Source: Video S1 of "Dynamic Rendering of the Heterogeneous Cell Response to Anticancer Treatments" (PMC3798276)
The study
The authors expose cultured human ovarian carcinoma cells (IGROV-1 line) to X-rays at 0.5, 2.5, 5 or 10 Gy, follow them by time-lapse microscopy and DNA flow cytometry, and build a computer model of how cells move through the cell cycle over successive generations.

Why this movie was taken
It is a representative control, with no irradiation, for comparison with the irradiated samples. Cells were seeded in six-well plates two days before time 0 and were in exponential growth. Imaging is transmitted-light phase contrast with a 10x (0.30 NA) objective at 37°C and 5% CO2; there is no fluorescent marker and no colour. Single panel, one fixed field of view. Images were captured every 20 min for 72 h; the caption says one frame per hour is shown, but the file has about 54 frames with a printed clock from 0 h to 70 h, so the exact spacing is unsure. No scale bar is given. In the study, every cell present at 0 h and its descendants were tracked manually.

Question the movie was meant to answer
What do individual untreated cells and their descendants do over about three days, and when?

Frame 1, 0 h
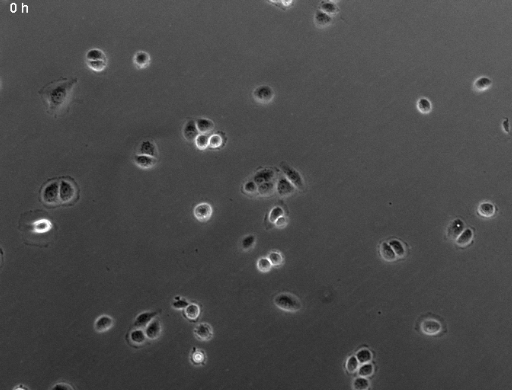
These are IGROV-1 ovarian carcinoma cells, an epithelial line that grows attached to plastic. Each cell grows through G1, copies its DNA in S phase, passes through G2, then loosens its adhesions, rounds up and splits into two daughters that flatten again. Phase contrast follows optical thickness, so flat interphase cells look dark and grainy, while rounded cells stand tall and carry a bright halo. It cannot separate G1, S and G2, so division times must be read from rounding and splitting. Without X-ray damage to engage checkpoints, this control should show the normal intermitotic times, their spread between sister cells and lineages, and the background rate of death or failed division.

At 0 h the population is sparse, with roughly fifty cells and plenty of open substrate. Many sit as touching pairs or islands of three to five, probably sisters and cousins that stayed together after dividing since seeding. The cells look unsynchronised: most are flat or compact, while the isolated bright sphere near the central island may be in mitosis, and the bright round doublets may be newly separated daughters. Rounding alone could also mean weak attachment or early death, as could the intensely refractile cell at the left; only their next behaviour will tell.

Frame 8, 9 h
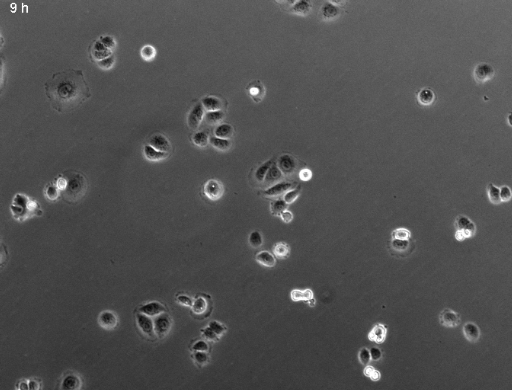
Cells are entering mitosis independently across the field, as expected of an unsynchronised population. The lone spindle-shaped cell below centre is still flat at 5 h, a bright ball by 6 h and a dumbbell at 9 h, so the contractile ring is pinching it after about two to three hours of rounding. The isolated cell at lower right is round by 4 h and has cleaved by 6 h, and its daughters have re-spread and parted by 9 h.

Sisters can stay close in timing. Both members of the upper-left pair divide at around 5 to 7 h, whereas in the large left-hand pair one has apparently divided by 9 h and the other remains flat.

The sphere near the central island spreads by 4 h without dividing and rounds again by 7 h, so it was probably just weakly attached. The two bright cells in the upper island were each entering division, taking that group from four to six by 4 h. The refractile left cell is alive: by 2 h it is a ragged, ruffling, crawling body with a bright round body on it, but two separate daughters are not resolved. One upper-left cell stays round from 1 to 9 h around a dark centre like an interphase nucleus, so poor spreading is at least as likely as delayed mitosis.

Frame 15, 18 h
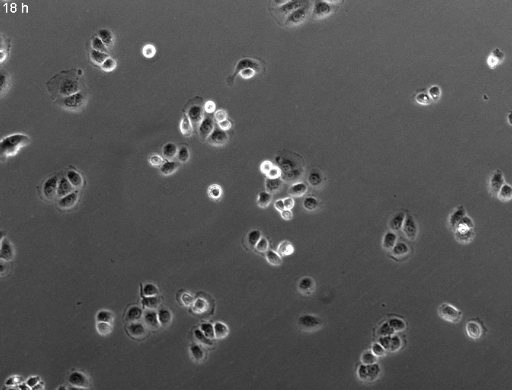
Most of these untreated cells are passing through mitosis efficiently, and small islands are growing into clonal colonies. The very large, flat upper-left cell becomes a ball between 9 and 10 h, within 80 minutes, and has two re-spreading daughters by 13 h, so even strong adhesion is dismantled and rebuilt quickly.

Relatives vary in timing. Both cells of the pair left of centre divide together near 16 h, making four, whereas the lower-left trio divides in turn, starting around 12 h, and reaches six by 18 h. In the right-hand group, one cell stays round from 12 to 16 h before splitting by 17 h, probably a longer wait at the spindle checkpoint.

In the upper island, where four of the six cells were born between 1 and 4 h, members begin to round again at 17 h. The lower-right sisters born by 6 h have not divided again, giving them an interphase of at least 12 h.

The round upper-left cell keeps a dark, nucleus-like centre and even elongates up to 17 h, so it was probably a poorly spread interphase cell rather than one arrested in mitosis. At 18 h it contracts to a compact bright sphere, which may be its true mitotic entry.

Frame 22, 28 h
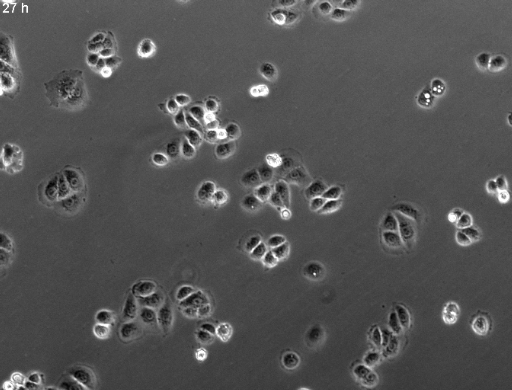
Some lineages are now entering a second observed round of division, which gives the first full intermitotic times. In the upper island four of the six cells divide between about 17 and 22 h. Only two of the six predate the births at 1 to 4 h, so at least two of these are second divisions, with cycles of roughly 15 to 21 h. In the upper-left island, probably descended from the pair that divided at 5 to 7 h, the four cells round up from about 23 h and number about eight by 27 h, a cycle near 18 to 20 h. One lower-right sister born by 6 h rounds at 26 h and is pinching at 27 h, about 20 h after birth. Its sister has not split, so shared birth does not guarantee equal timing.

The flat upper-left cell's two daughters lose the border between them at 26 to 27 h and become one broad body with two nuclei, so cytokinesis has probably regressed, unless one has slid beneath the other. The round upper-left cell relaxes by 19 h still single, and is about a fifth wider than at 7 h, so it is growing rather than dying.

The lone sphere left of centre divides at 19 h; one daughter spreads while the other stays small and refractile. At the central colony's edge a bright doublet appears at 18 h. One body flattens by 21 h; the other stays a compact sphere to 26 h and looks irregular by 27 h, suggesting a delayed mitosis or a daughter that cannot spread. The upper-right pair gains bright inclusions without dividing, perhaps vacuoles or lipid.

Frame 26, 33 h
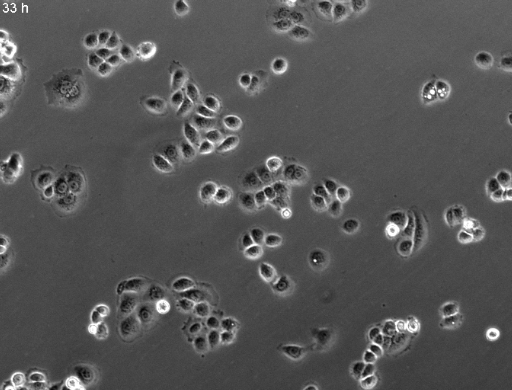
The second round of division has spread to many lineages, and sister synchrony varies. Both cells of the lower-left pair, born by 12 h, are rounded by 30 h and divide together, making four by 33 h, a cycle near 20 h for each. In the four-cell island right of the central colony, two members divide within about an hour, at 29 to 30 h, but two do not. The broad, flat right-hand island begins dividing by 31 h, and another member is round at 33 h.

Mitosis can be brief: one central-colony cell is flat at 27 h, round at 29 h and two re-spreading cells by 30 h. The delayed lower-right sister becomes a bright sphere at 33 h; if this is mitosis, its interphase lasted several hours longer than its sister's.

Some daughters leave: a pair separates from the island below centre, probably through weak cell adhesion and active crawling.

The sphere at the central colony's upper edge dims at 29 h, is part of a bright dumbbell at 30 h, and by 31 h is a single sphere again, beside a flat cell that soon shows two nuclei. Either its own cleavage failed, or the flat neighbour rounded against it and re-flattened without completing cytokinesis. Death is less certain in either case.

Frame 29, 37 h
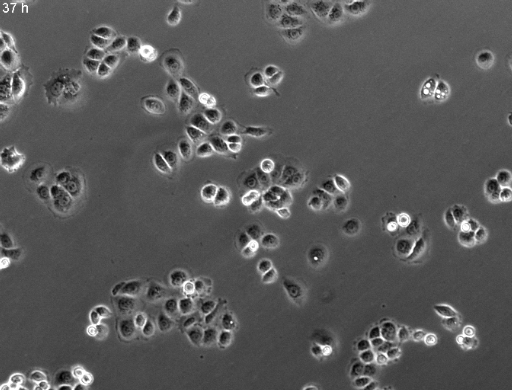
Second-round divisions are now widespread, and most still take only one to two hours. In the long upper-central colony, three cells divide in turn: one is splitting at 34 h, while two others are round at 35 h and paired by 37 h. One resulting cell is already elongated and extending outward, probably crawling.

The delayed lower-right sister did enter mitosis: it splits at 34 h, about 27 h after birth against about 20 h for its sister. By 37 h its progeny look like three unequal bodies, so multipolar division is possible, though a large bleb could look similar.

Of the pair that left the island below centre, one divides at 34 h and its partner crawls off undivided. Near the top, a cell that had drifted off rejoins a pair and divides, making four. It is the sister of the pair's mother: the two were born together between 7 and 12 h, yet one divided at about 27 h and this one at about 35 h, so sisters can differ by about 8 h.

The upper-left round cell turns compact and bright at 37 h, 18 to 19 h after its earlier contraction, so it is probably entering mitosis. The central colony's sphere persists without dividing or fragmenting, and the vacuolated pair also remains undivided.

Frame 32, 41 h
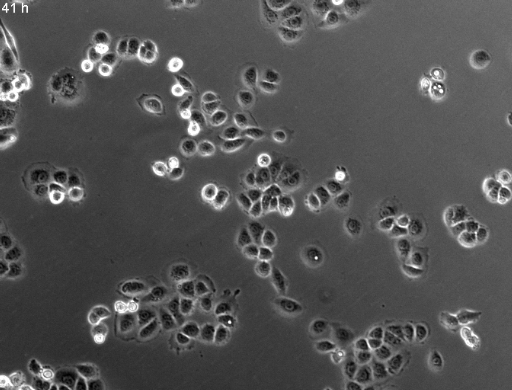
The fastest lineages are now entering a third observed round of division. At least two of the upper-left island's eight cells, born around 23 to 27 h, become spheres by 41 h, roughly 14 to 18 h after birth, if these are mitoses. In the upper-central colony, several members round within a few hours, and in the broad left-hand island one cell divides between 40 and 41 h as a neighbour rounds. One vacuolated upper-right cell divides after 38 h, about 23 h after birth, showing that its inclusions do not block mitosis.

Abnormal divisions also show. The round cell touching the upper-left chain is lobed at 38 h and partitioned into three or four compartments by 41 h, which suggests a multipolar cleavage whose products stay together. The large flat cell below, binucleate since its daughters' border vanished, draws in to a bright, lobed body at 40 h and is one broad cell with several nuclear outlines by 41 h, probably a mitosis without cytokinesis.

The three lower-right bodies collapse into one irregular refractile mass, so failed separation or early death fits better than completed multipolar division. A small cell at the central colony's lower tip, round since the first hours, loses its separate outline against the neighbouring flat cell.

The outward-crawling cell stretches a thin rear tether from the colony at 38 to 40 h and is free by 41 h.

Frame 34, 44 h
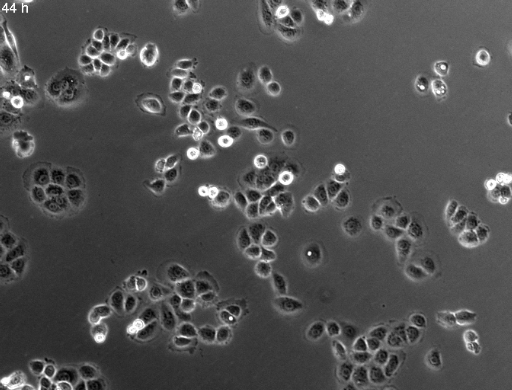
A wave of mitoses among relatives is adding cells quickly in the upper-left and upper-central colonies. The upper-left spheres become clustered doublets by 42 h and compact, re-spread cells by 44 h, confirming that they were third-round mitoses. Four spheres along the upper-central chain also divide; their daughters pack tightly while other members round up.

Timing still varies. The round cell left of the central colony splits only by 44 h, whereas the last sphere in the broad left-hand island has already re-flattened. There, two nuclei lie side by side with no clear border, so the daughters may be tightly joined or cytokinesis may have failed.

The multilobed upper-left cell is now separate from its island and again rounded within a single outline, so its cleavage has stalled or its parts remain pressed together. The large flat cell below it stays one body with several nuclear outlines, consistent with repeated mitosis without lasting cytokinesis; in other cultured cells, multinucleate cells formed when cytokinesis regresses can cycle again and divide abnormally (PMC4891019).

The lower-right mass again resolves into distinct, less refractile bodies, so my suggestion of early death now looks weaker.

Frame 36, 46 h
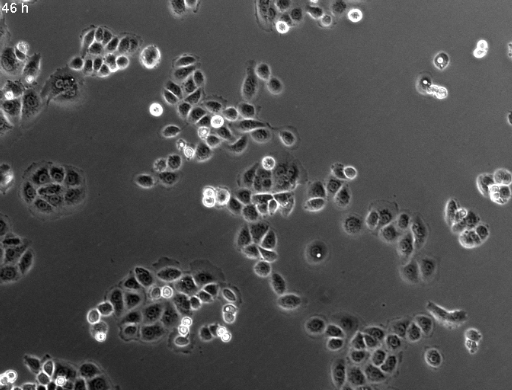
A tight burst of mitoses runs through the large lower-left colony. Three cells near its upper right are flat at 44 h and already pinched doublets at 45 h, so rounding and cleavage fit within about 80 minutes, and most of their daughters have re-spread by 46 h. Such close timing suggests related cells with similar cycle lengths, though shared local conditions could contribute. At its right edge, a cell carrying a bright inclusion rounds by 45 h and is a doublet by 46 h, with the inclusion in only one daughter.

Slow lineages are also catching up. The second vacuolated upper-right cell divides at 46 h, about 30 h after birth against about 23 h for its sister, and a lone cell nearby, born at 14 to 16 h, cleaves at 46 h too, an equally long cycle.

In the central colony, a lower cell rounds at 45 h and yields two small cells, whereas the upper-edge sphere still does not divide. The bright sphere beside it re-flattens into a region with several nuclei, so its cytokinesis is uncertain.

Borders now look clearer between the broad left-hand island's daughters, making failed division there less likely. The multinucleate upper-left cell remains undivided but extends a process, so it is still motile.

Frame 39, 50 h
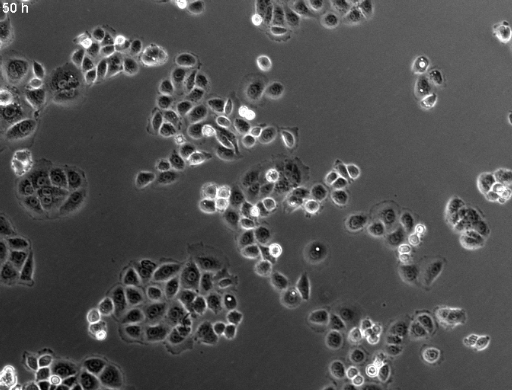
Division continues in bursts spread across different colonies rather than in one population-wide wave. In the right-hand island two neighbours are still flat at 49 h and are both cleaved doublets by 50 h, and several lower-right colony cells round or split from 48 h, so nearby cells, perhaps relatives, stay closely timed. In the lower-left colony, daughters of the earlier burst have flattened back into the sheet. At the end of the chain below centre, a flat cell becomes a bright doublet by 48 h, and its daughters have spread by 50 h, with the inclusion visible in only one.

The small cluster left of the central colony becomes four when its undivided member splits around 48 to 49 h. Upper-right vacuolated cells re-spread as separate bodies, supporting completed cleavage.

The multilobed upper-left cell, never well spread since the start, flattens as one outline enclosing several dark compartments, which argues against early death; whether it holds several nuclei or several tightly packed cells is not yet clear. The central colony's upper-edge sphere still neither divides nor fragments. A neighbour rounds against it at 48 h and has re-flattened by 49 h into the region with several nuclei, again without two clear daughters.

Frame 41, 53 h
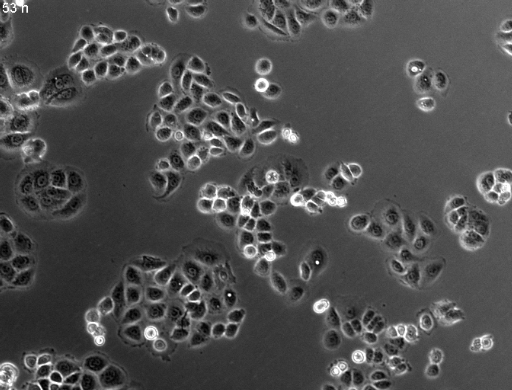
Division peaks locally in the central and lower-right groups, and daughters re-form cell contacts within an hour or two. In the stem below the central colony, a flat cell becomes a pair by 52 h and two snug, flattened cells by 53 h. An isolated lower-right cell, present as one body at 50 h, is a bright doublet at 52 h and two darker, re-spreading cells by 53 h.

Mitotic rounding also loosens cells from neighbours: the outermost cell at the upper-central colony's right edge pulls into a detached sphere by 52 h and cleaves by 53 h. A cell of the four-cell island right of the central colony rounds, then divides against the adjacent cluster, so colonies are beginning to meet. The spindle-shaped cell at the end of the chain crawls across to a lone flat cell, further blurring ancestry.

The large upper-left "multinucleate" cell now shows a border between its nuclei, so it may be two cells. The central colony's upper-edge sphere remains unchanged.

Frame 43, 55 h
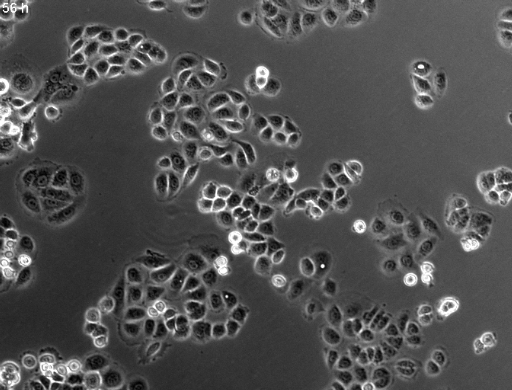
Mitosis continues as local bursts, now strongest in the right-hand island and the left-edge colony. Three right-hand island cells, still flat at 54 h, are spheres or a doublet by 56 h on the printed clock, and several left-edge cells round in the same interval. Such clustering fits related cells with similar cycle lengths.

A flat, ruffled cell at the lower-left colony's upper margin draws in its edge by 54 h and is a bright doublet by 56 h. The broad cell beside the central colony's persistent sphere appears to withdraw its lamella and round, probably entering mitosis. The persistent sphere itself is unchanged.

The once-round, multilobed upper-left cell now resolves: bright borders cut its flattened body into at least two or three cells, one carrying an inclusion, while part may stay binucleate. Its earlier lobing was therefore probably a multipolar division completed late, rather than simple exit from mitosis without cleavage.

After cleavage, daughters either scatter or cohere. The bright doublet above the lower-right colony re-spreads by 54 h and its daughters crawl apart, whereas the upper-central colony's edge cells form a tight, separate patch of about six. The chain beside the central colony flattens and joins the neighbouring island.

The large upper-left cell's internal border is no longer clear, so it may be multinucleate after all.

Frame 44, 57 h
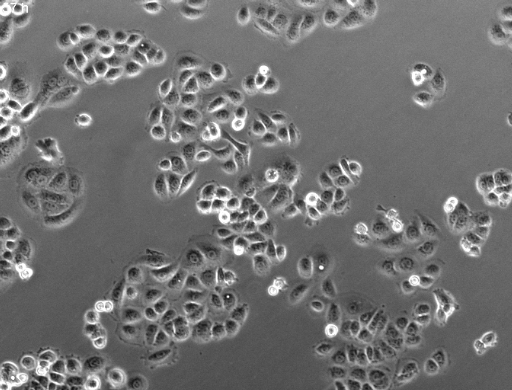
The mitoses that began a frame ago are now being resolved, mostly within about 80 minutes. At the left edge, one colony cell goes from sphere to bright doublet while several rounded neighbours darken and flatten. A rounded cell on the lower-left colony's margin also becomes a doublet, as does the sphere below the central colony. In the right-hand island, the lower rounded group has largely re-spread, and an upper cell is now a bright, ruffled pair, so divisions there remain staggered.

The bright cell beside the central colony's persistent sphere is replaced by a broad, flat region without clearly separate daughters; mitotic exit without cytokinesis is possible, but unproven. The persistent sphere is unchanged.

Motility also resumes: the irregular refractile cell above the lower-right colony flattens and extends ruffled protrusions. A ragged, refractile cell that has crawled between the left-edge cells and the broad left-hand island for hours returns to that island; it resembles the ragged cell seen there since 2 h, which has not visibly divided. The large upper-left "multinucleate" body now shows an elongated, separately bordered portion, again favouring two cells.

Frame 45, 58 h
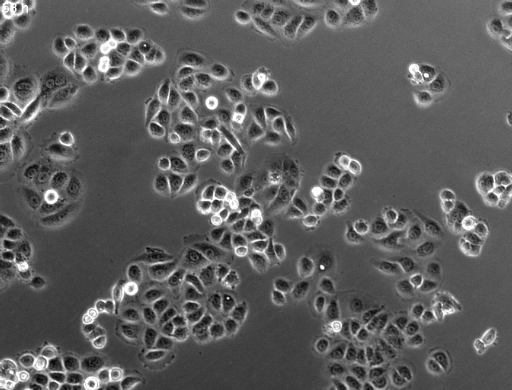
Relatives in the upper-left colony are dividing almost in step again: two neighbours that were still seated in the sheet at 57 h are both cleaved doublets by 58 h, so rounding and furrowing took 80 minutes or less. Other cells are just entering mitosis. One cell in the upper-central colony and one in the broad left-hand island go from flat to a sharp sphere, the latter showing that even these very spread cells dismantle their adhesions quickly. Earlier divisions are finishing, as the bright pair in the upper-central colony and the ruffled pair below the central colony flatten into separate daughters.

The central colony's persistent sphere finally changes, losing its crisp halo and becoming mottled. It may be flattening, or breaking down after long arrest; its next shape should tell.

The ragged cell above the broad left-hand island spreads into a large flat cell, arguing against death. A small round cell now touches it, probably the lone cell nearby at 57 h, having crawled over.

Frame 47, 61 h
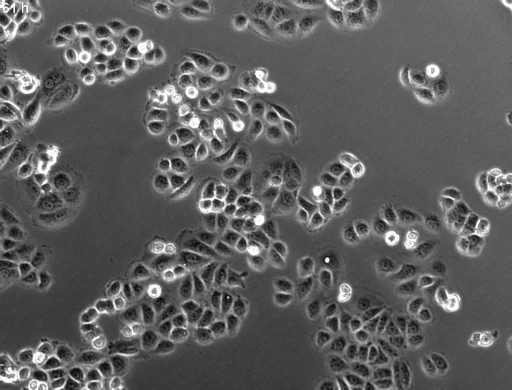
The upper-central colony enters a dense mitotic burst, probably because related cells have inherited similar cycle lengths. It has few rounded cells at 58 h, several spheres at its left edge and interior by 60 h, and clusters of small bright bodies by 61 h, some likely newborn daughters. Elsewhere division stays fast: a sphere below the upper-left colony at 60 h is a pair one hour later, and a large cell at the lower-left colony's upper margin retracts at 60 h and is cleaved by 61 h. The sphere in the broad left-hand island has re-flattened by 60 h, with the number of daughters unclear.

Two very spread cells collapse into irregular, bright, lobed masses by 61 h: one beside the large upper-left "multinucleate" body, the other the ragged cell that had joined the broad left-hand island. Abnormal or multipolar mitosis and death with blebbing are both possible, so my argument against death for the ragged cell was premature.

The central colony's persistent sphere keeps fading without scattering fragments, favouring flattening, though slow breakdown remains possible.

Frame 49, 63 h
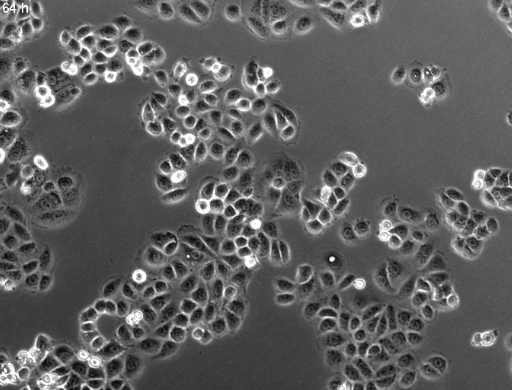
The upper-central colony's mitotic burst is mostly resolved: its small bright bodies had largely spread by 64 h on the printed clock into more numerous flat cells. The colony also loosens and extends toward its upper-left neighbour, probably as daughters rebuild adhesions and crawl.

The two lobed masses change differently. The one beside the large upper-left "multinucleate" body re-flattens by 62 h, mainly into one broad cell, so death there now looks unlikely but a mitosis without cytokinesis is possible; an adjacent bright pair at 64 h probably comes from a separate division. The mass above the broad left-hand island separates into two bright bodies by 62 h. The lower one fades and the upper becomes a smooth oval, consistent with anaphase elongation but not proof of it.

In the isolated upper-right group, one sphere cleaves by 62 h and its daughters flatten as a neighbour rounds, then becomes lobed. The central colony's persistent sphere remains small and faded, neither dividing nor fragmenting.

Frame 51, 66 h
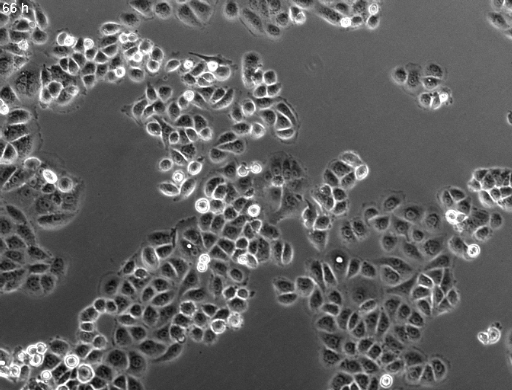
Divisions keep resolving while a few cells stall. The bright pair beside the large upper-left "multinucleate" body flattens into clearly bordered cells by 66 h, and the bright pair in the lower-right colony has joined the sheet by 65 h. In the isolated upper-right group, the lobed mass becomes compact, separate-looking cells, supporting completed division. New mitoses continue: at the central colony's upper edge, a bright doublet appears between 65 and 66 h, and a cell in the broad left-hand island rounds.

The smooth oval above that island stays uncleaved for two hours. Anaphase normally lasts minutes, so my earlier suggestion now looks wrong; delayed exit or a dying, poorly attached cell fits better. A sphere at the central colony's left margin also stays round throughout, perhaps in slow mitosis.

The upper-central colony loosens further into strands, its margin cells extending pointed protrusions and one long, thin process, probably through crawling that outpulls weak contacts. The small, faded persistent sphere is unchanged.

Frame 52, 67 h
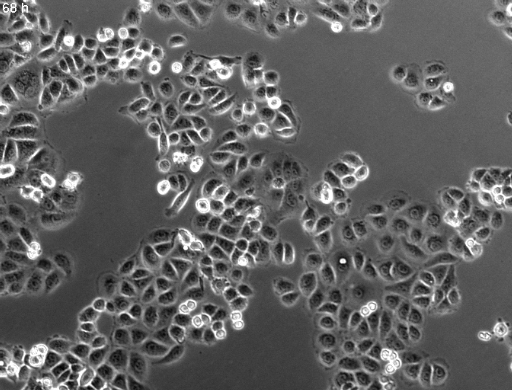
Divisions proceed in several colonies at once, still as local bursts. By 68 h on the printed clock, spheres at the lower-left colony's right edge have become doublets, and four bright bodies in the lower-right colony probably come from two neighbours dividing together. The inclusion-bearing cell at the lower-left colony's upper margin draws in and becomes lobed, probably in division, while the doublet at the central colony's upper edge flattens.

Left of the central colony, one sphere is apparently replaced by two snug daughters. A neighbour rounds, and another stretches into a spindle, probably crawling. A granular, knobbly body just above could be a blebbing mitotic or dying cell.

In the broad left-hand island, the round cell probably becomes the ruffled, lobed mass at the edge, and a ragged bright pair appears. The smooth oval remains uncleaved, as does the sphere at the central colony's left margin, strengthening the case for arrest.

The broad upper-left cell that had collapsed into a lobed mass at 61 h now shows several clustered nuclear outlines in one body, as expected if it left mitosis without cytokinesis. The original "multinucleate" body beside it is being overgrown by smaller cells, so its own state can no longer be read.

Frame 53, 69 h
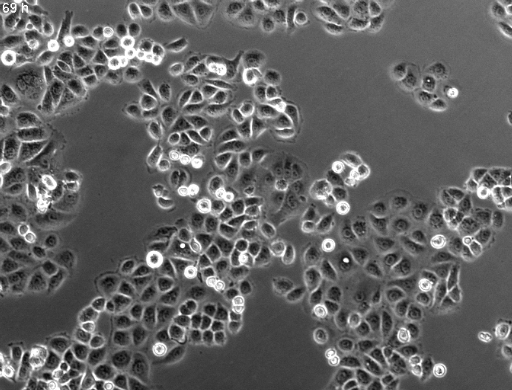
One round of mitoses closes as another opens, so the untreated cells are still proliferating at 69 h, near the end of the recording. At the lower-left colony's right edge, the doublets re-spread into a tight patch of about a dozen small cells, while a marginal neighbour goes from flat to cleaved within 80 minutes. The four bright bodies in the lower-right colony also flatten, supporting two paired divisions, and several new spheres appear across that colony.

Left of the central colony, the spindle-shaped cell is gone and a bright doublet lies beside its former place, probably its daughters, so crawling cells can round and cleave quickly. The granular body above is replaced by bright, rounded bodies, favouring mitosis over death. The ruffled cell at the broad left-hand island's edge becomes two small cells.

In the four-cell island's descendants, right of the central colony, a bright lobed pair becomes one broad granular body with a small cell against it. Two bodies were there before, so simple re-spreading is as likely as failed cytokinesis. The smooth oval, left-margin sphere and faded persistent sphere remain undivided.

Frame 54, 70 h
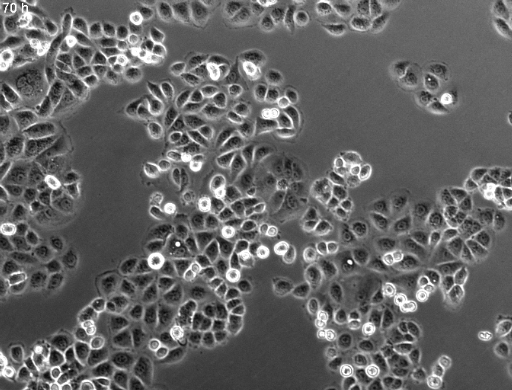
The untreated population ends the recording still dividing. Beside the right-hand island, a sphere becomes two snug, flattening daughters between the last two frames. An oval cell at the central colony's right margin goes straight to a cleaved doublet, while four nearby cells are round, probably the next mitoses. Along the lower-right colony's left edge, one sphere becomes a doublet and a neighbouring oval cell apparently does too. The furrowed pair at the lower-left colony's edge flattens into the sheet.

The granular body right of the central colony spreads wider but stays mottled, with a small cell still beside it, so failed cytokinesis remains only one possibility; the sphere next to it appears to yield two small cells. The ragged pair in the broad left-hand island flattens, making death there less likely. The smooth oval, left-margin sphere, faded persistent sphere and the multinucleate cell at the upper left do not divide.

Roughly fifty cells have become about four hundred, consistent with about three rounds of division despite occasional delay, failed cleavage and little clear death.

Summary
IGROV-1 cells grow while spread on the plastic, then release most of their adhesions, round up, cleave and re-spread. Phase contrast makes each mitosis visible as a bright sphere or doublet. About fifty scattered, unsynchronised cells at 0 h became about four hundred by 70 h, roughly three doublings, although cells crossing the field edges also affect the count. First divisions came independently across the field (0 to 18 h). Second rounds began at about 18 to 20 h in the upper island and were widespread by 37 h, and the fastest lineages started a third by 41 h. Most mitoses lasted one to two hours. From about 44 h, divisions clustered in bursts within individual colonies, as at 61 h in the upper-central colony, probably because relatives keep similar cycle lengths. In a colon cancer line, sister cycle times correlate strongly (about 0.73) but mother and daughter times do not (PMC6299096). Some daughters stayed in tight islands while others crawled away, and by 70 h many colonies had merged. A few cells stayed round or failed to keep their daughters apart; clear death was rare.

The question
Untreated cells repeatedly divide, usually into two daughters that divide again. Followed lineages gave intermitotic times of about 15 to 21 h in the upper island, 18 to 20 h in the upper-left island and about 20 h for both lower-left sisters. Other sisters diverged: about 20 versus 27 h at lower right, a gap of about 8 h near the top, and about 23 versus 30 h for the vacuolated pair. Apparent third-round intervals were 14 to 18 h.

The movie answers this partly. The 0, 37, 53 and 70 h frames show sustained proliferation clearly, and 17 to 46 h gives the best division timing. Crowding, migration and sampling every 80 minutes defeat complete pedigrees, especially after 50 h. Phase contrast cannot time G1, S or G2, and irradiated movies are needed for comparison.

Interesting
Staying round did not mean one long mitotic arrest. The upper-left round cell kept a dark, nucleus-like centre and widened by about a fifth between 7 and 27 h. It contracted like a mitotic cell at 18 h without dividing, contracted again at 37 h, became lobed, and by 56 h lay flat as several bordered cells. A poorly spread cell that failed one division and then divided abnormally fits best. I am confident of the shapes, less so of the cause. The central colony's sphere is different: compact from 18 to 26 h, then round but dimmer, fading after 58 h. Histone H2B and tubulin reporters would distinguish arrest from poor spreading.

Cytokinesis sometimes appears to reverse even without radiation. The flat upper-left cell divided by 13 h, its daughters' border vanished at 26 to 27 h, and the joined body rounded at 40 h only to re-flatten with more nuclear outlines. A neighbouring cell did much the same at 61 h. Overlap is the main alternative; a membrane marker would settle it. This background matters when giant cells are scored after X-rays.

Colonies differ in cell size and output: the upper-left pair made a crowded patch of small cells, while the broad left-hand pair reached only about eight large cells by 53 h. Ploidy is a plausible cause, since IGROV-1 was first described as a mixture of pseudo-diploid and hypo-tetraploid cells (PMC11213756), but that is a guess here; subcloning with DNA-content measurement would test it.

Bright inclusions did not prevent division and twice appeared in only one daughter (46 and 50 h), most likely by chance partitioning of vacuoles or lipid; organelle dyes would show their identity.

